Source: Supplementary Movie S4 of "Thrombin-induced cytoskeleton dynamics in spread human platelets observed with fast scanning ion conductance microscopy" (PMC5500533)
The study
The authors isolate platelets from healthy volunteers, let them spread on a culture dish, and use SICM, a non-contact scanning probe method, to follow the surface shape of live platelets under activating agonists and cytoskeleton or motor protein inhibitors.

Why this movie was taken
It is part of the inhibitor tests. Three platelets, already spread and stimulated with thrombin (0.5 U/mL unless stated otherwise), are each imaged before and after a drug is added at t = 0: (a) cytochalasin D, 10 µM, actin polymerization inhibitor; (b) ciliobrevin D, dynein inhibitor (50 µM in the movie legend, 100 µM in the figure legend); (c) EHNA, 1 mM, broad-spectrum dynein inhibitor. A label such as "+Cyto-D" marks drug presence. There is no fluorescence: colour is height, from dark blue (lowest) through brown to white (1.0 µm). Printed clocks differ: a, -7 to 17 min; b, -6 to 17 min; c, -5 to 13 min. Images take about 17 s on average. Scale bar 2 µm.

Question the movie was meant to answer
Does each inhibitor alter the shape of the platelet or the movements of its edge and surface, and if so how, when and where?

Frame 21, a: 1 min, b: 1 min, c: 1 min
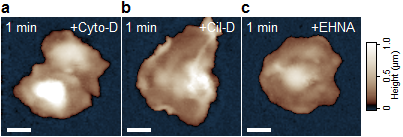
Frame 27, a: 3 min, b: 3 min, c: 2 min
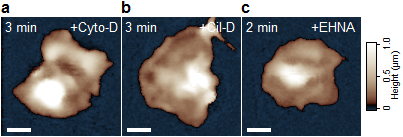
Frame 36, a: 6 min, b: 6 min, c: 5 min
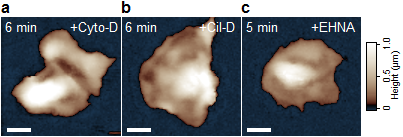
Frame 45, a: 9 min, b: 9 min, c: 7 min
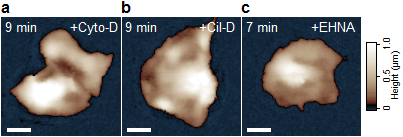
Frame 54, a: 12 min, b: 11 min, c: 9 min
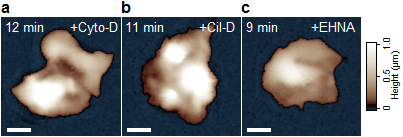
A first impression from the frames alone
The two satellite domes grow near where the last ruffles died. Seen: in frames 20-22 the last clear ruffles of b rise on the upper-left and lower-left margins and then fade. A lower-left bump is present at frame 30. By frames 40-48 lasting swellings grow near both sites, the upper-left one roughly a micrometre further inside, and at frame 54 these are the two satellite domes. Inference: stalled ruffles may leave folded membrane, actin or contents that are no longer carried inward and later seed pockets. Alternatively, both may mark local weak adhesion or cortex. The notes treat ruffles and domes as unrelated events.

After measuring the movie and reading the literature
One late platelet swelling starts at a ruffle
In the one filmed platelet given ciliobrevin D, one of two late swellings grows on the edge spot where a small last ruffle faded, but the other starts more than a micrometre from its ruffle, so a rule that dying ruffles seed the swellings is not supported.

One of two satellite domes, in the one filmed ciliobrevin platelet, grows where a late ruffle faded. The tests needed for a general seeding rule fail or cannot be run: domes are no closer to late ruffles than chance (P = 0.19-0.33 with all seven sites), the upper-left dome does not follow its ruffle, and no second ciliobrevin movie or actin image exists.

Seen, lower left. A small ruffle (0.11 µm excess) appears at the margin at frame 21. A bump of about 0.1 µm is found there through frame 28, steps up at frames 29-30, grows, and is carried inward as the edge retracts. The place is certain. Unbroken survival is weak: a second measure puts the lowest later excess at 0.06 µm, and the step may be a new event.

Seen, upper left. A larger ruffle peaks at frame 22 and is gone two or three frames later. The dome starts as a separate low peak by frame 24, 1.1-1.25 µm away, while a trace of the ruffle is still present. Nothing travels between them. The ruffle spot stays at 0.20-0.28 µm until frame 53 while the dome site rises above 1 µm.

Selection matters. A third ruffle, on the left edge, fades without a dome. Before the drug, ruffles visit every sector of the margin, so one is always near a marginal dome.

Controls are mixed. In S2 and S5, bumps of 0.08 µm or more lasted in 0 of 36 strong and 1 of 116 size-matched ruffles, and at the 0.05 limit in 1 and 5, but those margins never stop moving. Neither S4 control platelet makes separate satellite domes. However, a left ruffle of the EHNA platelet moves inward over frames 20-22 and joins a lasting swelling of the body, which is some evidence for a link that I cannot test further.

The platelet as a whole gains at least 24% in apparent volume from frame 19 to 52, nearly all after frame 24, while its area shrinks. I infer, at about 60%, that the domes are local foci of this swelling, placed by local cortex or adhesion. Cause and mechanism are untested.

The paper's text reports none of this. Its Fig. 4d map plots both sites without comment, and Supplementary Fig. 1d shows protrusions arising from a vanishing wave, the nearest precedent (PMC5500533). Fig. 4d resembles frames 36-52 better than its stated 10-15 min, by eye only.

Verdict: a real swelling at one of two ruffle sites in one cell; the seeding idea is not supported.

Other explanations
1. A ruffle remnant seeds the dome. Lower left: same place, weak bump between, for it; failure at the 0.08 limit and the step at frames 29-30 (about 2.5 min later, possibly a new edge event) against. Upper left: separate coexisting peak, against. Left edge: no dome, against. About 7% for both domes; about 25% for the lower left alone.
2. Chance proximity: 43 pre-drug margin peaks in 17 frames cover every 30-degree sector, so some ruffle lies near any marginal dome; P = 0.19-0.33. Compatible with the best explanation.
3. Shared weak cortex or adhesion marks both ruffle and dome: compatible with the lower left, untestable from height.
4. The ruffle's contents travel inward before arrest. In the EHNA platelet a late left ruffle does so: (51,28) frame 20, (49,35) frame 21, (53,41) frame 22, then a lasting 0.15-0.31 µm excess there that is part of the central body. This favours a ruffle-to-swelling link in 1 EHNA platelet, though not a separate dome, and a body excess was already near there at frame 19. The ciliobrevin upper-left kymograph shows no such travel.
5. Artefact: rejected for the swellings (drift below 1 px, smooth growth over 25 or more frames). The 1.0 µm ceiling hides peaks after about frame 50.
6. Drug toxicity or apoptosis rather than dynein inhibition: plausible for the swelling; the authors raise apoptosis for filopodia.

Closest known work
Nearest: PMC5500533 (source, opened): waves occasionally leave protrusions. Same: a raised feature follows a dying ruffle. Differs: these are mobile, drug-free and do not grow into domes. Left as new: one dome growing at a late ruffle site after ciliobrevin D, in one platelet.
PMC5532237 (opened, passages): bleb sites in Dictyostelium predicted from cell geometry, pseudopods biasing blebs to their flanks. Same: an earlier protrusion can bias a nearby bulge. Differs: fast blebs, other cell type, no ruffle remnant.
PMC5459805 (opened, passages): ballooning of human platelets in aggregates. Same: swelling of adherent platelets. Differs: plasma and collagen; no ruffle link in the passages read.
PMC11961229 (opened, passages): SICM of platelets swelling after hypotonic shock. Same: method and volume rise. Differs: no satellite domes in the passages read.
PMC7028084 (abstract only): partial Arp2/3 loss triggers blebbing in T cells; no site link in the abstract. Seven searches found no ruffle-to-dome report in platelets.

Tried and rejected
Upper-left ruffle drifting inward to become the dome: rejected, the peaks coexist and no ridge moves. Stage drift: rejected. Proximity better than chance: not found with all late sites.

Results that cut against a clean negative: (a) my first control used only ruffles of at least 0.2 µm, too strong to match the lower-left one (0.11 µm), so I repeated it at 0.08-0.2 µm. (b) Among 6 weak late margin peaks in the ciliobrevin platelet, 2 persist at 0.08 or more, both on the right edge beside the main dome, which grows there; the lower-left one passes only 0.05. Of the 2 strong ones, neither persists. (c) One of 4 strong pre-drug ruffles of platelet b persisted, beside the body. (d) In the EHNA platelet the top ruffle left 0.05 µm (1 of 1 at the 0.05 limit), and the left ruffle moved into the body swelling. (e) In the cytochalasin platelet one late peak site showed 0.15 µm within 0.5 µm at frame 36, then 0.07 and 0.03. (f) A 1 µm radius is uninformative: 3 of 14 in S2, 2 of 5 with blebbistatin, with control points also often positive.

